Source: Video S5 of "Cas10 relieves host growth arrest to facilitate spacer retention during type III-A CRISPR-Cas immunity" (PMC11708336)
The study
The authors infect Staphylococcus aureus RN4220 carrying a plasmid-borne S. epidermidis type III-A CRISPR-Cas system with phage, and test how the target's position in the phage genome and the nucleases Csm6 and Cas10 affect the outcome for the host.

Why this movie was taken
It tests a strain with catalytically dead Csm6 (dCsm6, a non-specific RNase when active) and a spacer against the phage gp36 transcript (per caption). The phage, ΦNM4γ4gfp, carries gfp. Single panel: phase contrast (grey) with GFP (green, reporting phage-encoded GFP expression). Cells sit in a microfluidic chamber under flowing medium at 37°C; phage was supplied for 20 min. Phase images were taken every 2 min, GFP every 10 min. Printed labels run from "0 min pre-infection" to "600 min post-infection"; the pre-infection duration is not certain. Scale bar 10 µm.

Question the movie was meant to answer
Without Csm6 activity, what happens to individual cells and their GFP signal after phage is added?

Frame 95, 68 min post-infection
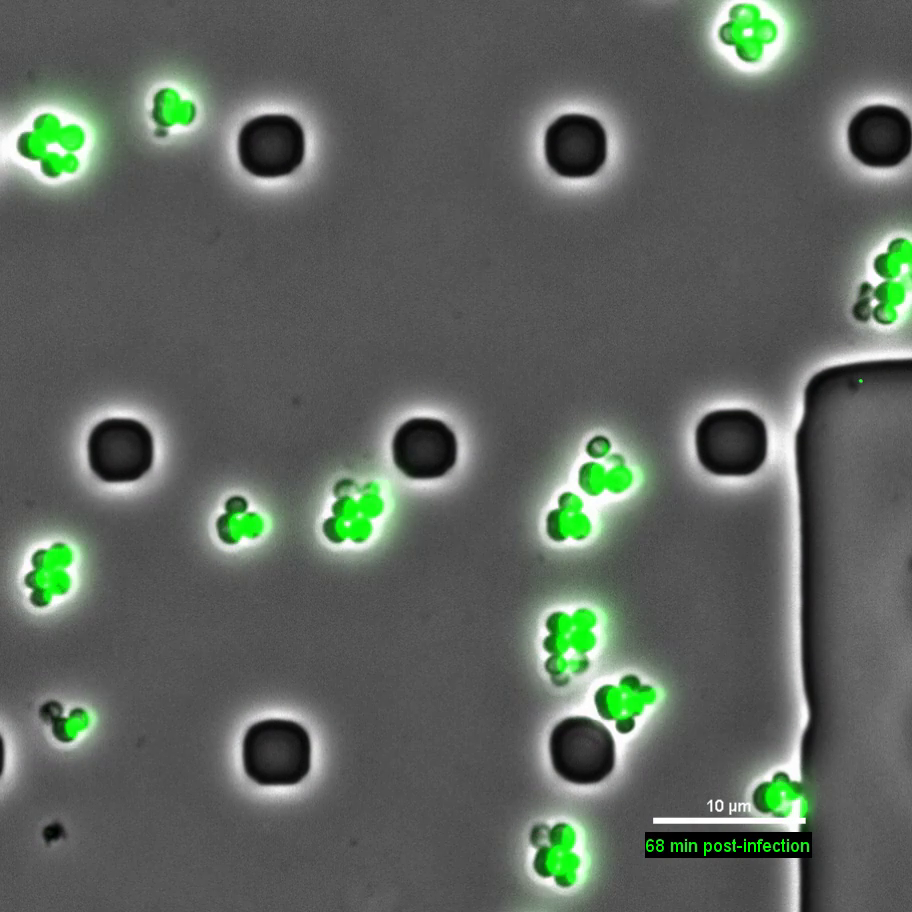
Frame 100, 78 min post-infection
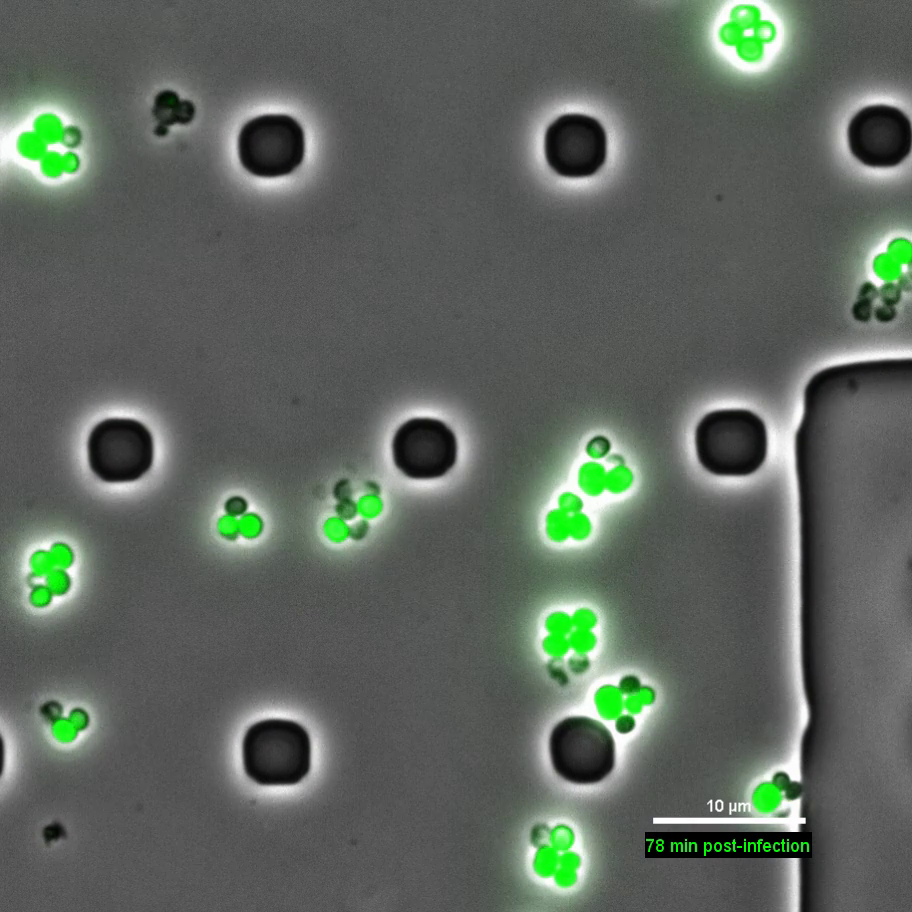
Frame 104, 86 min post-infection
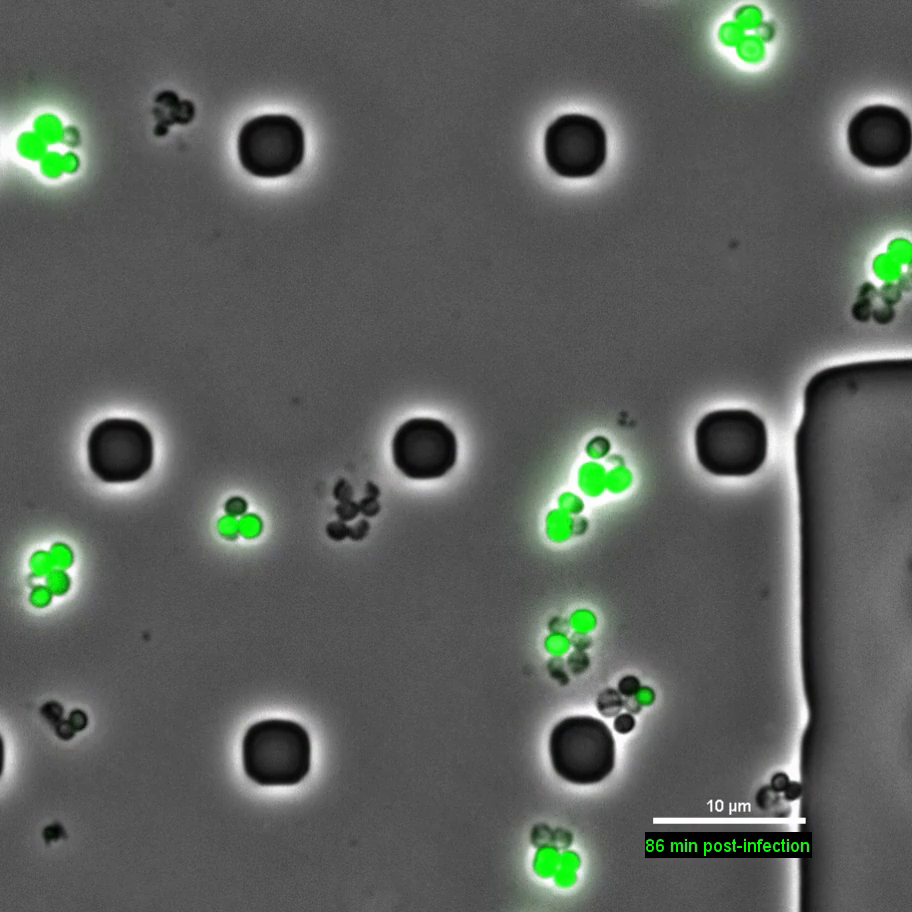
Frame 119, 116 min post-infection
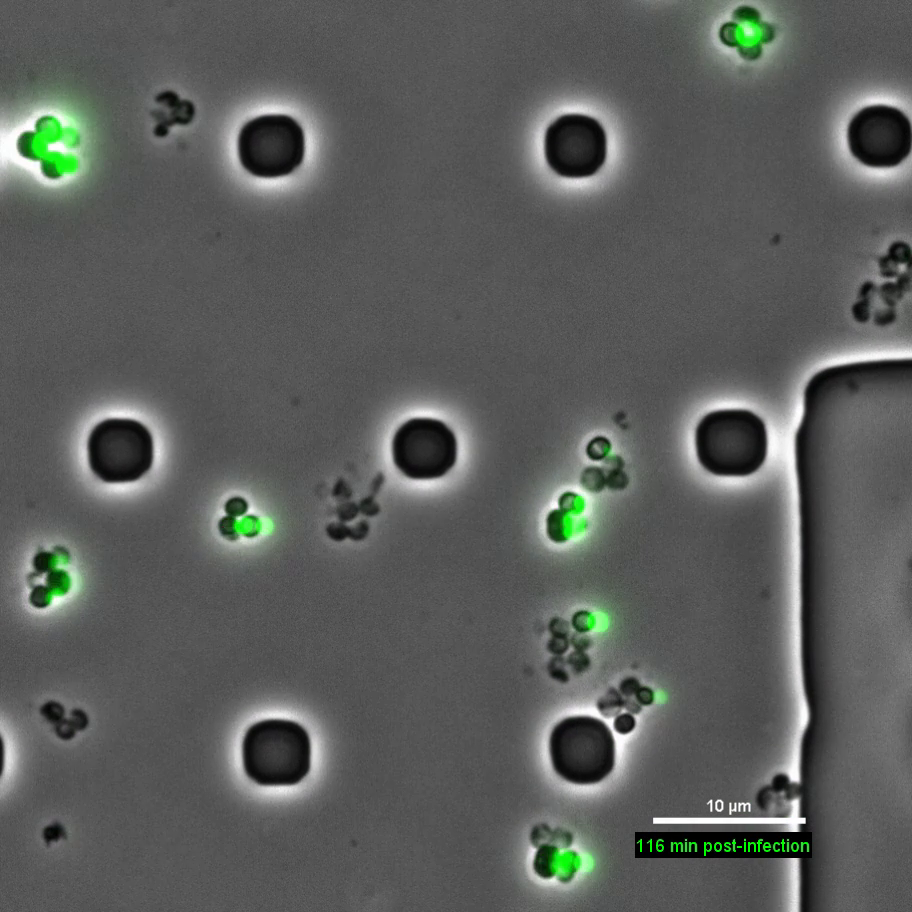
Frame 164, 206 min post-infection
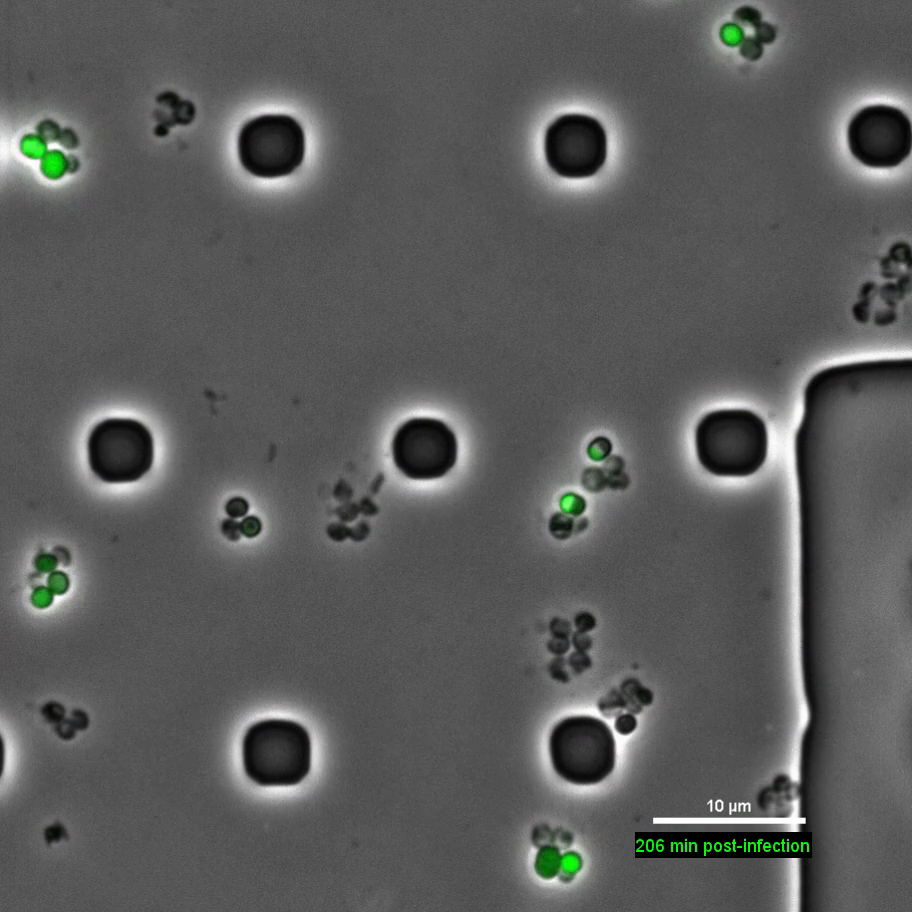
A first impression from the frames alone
Two sister compartments in one unsplit coccus keep different phage-expression states for hours. Seen: when the channels align, phage GFP fills mainly one side of a visible septum in both cells, on the same side from about 86-206 min to 600 min. Neither cell bursts or separates. Established: free GFP mixes within a compartment in seconds, so a sharp boundary implies a closed septum. Inference: phage entered or was expressed on one side only, so the unit of infection is the sealed compartment and not the visible coccus. Both clear cases are among the few non-lysing cells, so late septation might block phage spread between daughters or accompany survival.

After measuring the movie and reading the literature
Phage signal stops midway across two unsplit bacteria
In two round bacteria that did not split, green fluorescence made from a virus gene stayed brighter on one side for about eight hours, strongly so in one of them, as expected if a finished dividing wall had already sealed off two daughter cells.

The tests that would settle the cause, a septum dye, photobleaching one half, or a phage DNA label, cannot be run on this movie. What can be measured is that two cocci hold phage-encoded GFP unequally, one strongly and one moderately.

The green layer jumps by several pixels against a stable phase image, so I compared halves in frames where they agree. The upper coccus has 78-97 units of green in one half and 7-8 in the other at frames 124-204, and the imbalance lasts to the end (ratio 7-33). The drop falls on a phase-bright band. Four whole-green control cells reach only 1.04-1.45 at frames 134 and 164. In offset frames the green patch moves as a compact half-sized blob.

The trio's top cell is different from the first description. Both halves are green, in a ratio near 3 once saturation ends at frame 222. It shows a bright phase half beside a dark one, not a thin line, and green falls gradually, so a septum there is less certain. Early ratios were low in both cells, 1.4-1.6 in the upper at frames 80-84 and 1.3 in the trio at 90-104; saturation and neighbour glow may explain this, but both halves may have expressed GFP. Controls reach 2.3 in slightly offset frames, so such frames cannot settle the trio case.

The simplest explanation is a closed septum before splitting, a normal S. aureus stage (PMC4557339), with phage entry or expression differing between the two daughters. Free GFP mixes fast in one cytoplasm (established). Entry on one side only is not shown.

The link with survival is unsupported. About nine other unlysed cells look evenly green, lysing cells could not be scored, and neither cell grew: fitted area fell from 501 to 471 and from 471 to 398 px. 'Unlysed' does not mean alive.

Repetition is thin: one S2 coccus shows a 1.4- to 2.1-fold difference in seven frames but is equal or reversed in three. S6 gave no clear case and shows how channel shift makes false half-green cells. Three other movies were not scored.

Figure 2D prints these cells without comment; its spc47 label suggests swapped captions. Supplementary figure images were not opened, only their text was searched. Four searches found no report of phage expression held in one half of a coccus. This is a real but mechanistically expected pattern, with one strong example.

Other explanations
1) Channel misregistration: real in this movie and S6, where it makes false half-green cells. Unlikely here because the difference persists in aligned frames and as a compact patch in offset frames: about 3% upper, 8% trio. 2) Saturation or overlay: inflates or flattens the trio early, but its ratio stays near 3 once unsaturated; upper cell unaffected from frame 104: about 2% and 5%. 3) Two apposed or overlapping cocci, not one septate cell: about 5% upper, 15% trio. 4) GFP gathered at one pole or excluded from part of a single cytoplasm: about 5% upper, 10% trio. 5) Not an alternative to the septum but to one-sided infection: both halves expressed GFP and one lost it or made less. Early upper ratios of 1.4-1.6 fit this or neighbour glow; about 50% for the upper cell, and favoured for the trio, where both halves are green. 6) Link to survival: slow or dormant cells might both fail to split and fail to lyse; untested, as the pre-infection areas in a check do not isolate these cells.

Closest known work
PMC4557339 (opened by search terms) is the nearest: S. aureus Phase 3 cells carry a complete septum before splitting. Same: unsplit septate coccus. Different: no phage and, in the passages returned, no cytoplasmic GFP test. PMC11708336 (source; searched passages and Figure 2 opened): the same cells pictured, pattern not described. Not opened, abstracts only: PMC7427965, PMC12607732, PMC6760813 (septum geometry and splitting, no phage expression); PMC4126663 (variable outcome between lambda infections, no septum). Left as new: phage-encoded GFP held unequally across one coccus, in 2 cells plus one weak case. Four title/abstract searches found no such report, which is weak evidence of absence.

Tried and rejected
First channel-split crops missed the cells and were redone. Half-green candidates in S6 were rejected as channel shift. An S2 coccus near (640,640) looked half green but its boundary moved between frames. Pre-infection area tracking failed to isolate these two cells, so no growth-rate claim is made. Half-positive cells were not counted among lysing cells, which are mostly saturated. The claim that the step is steeper than in controls was dropped: only half ratios were compared.

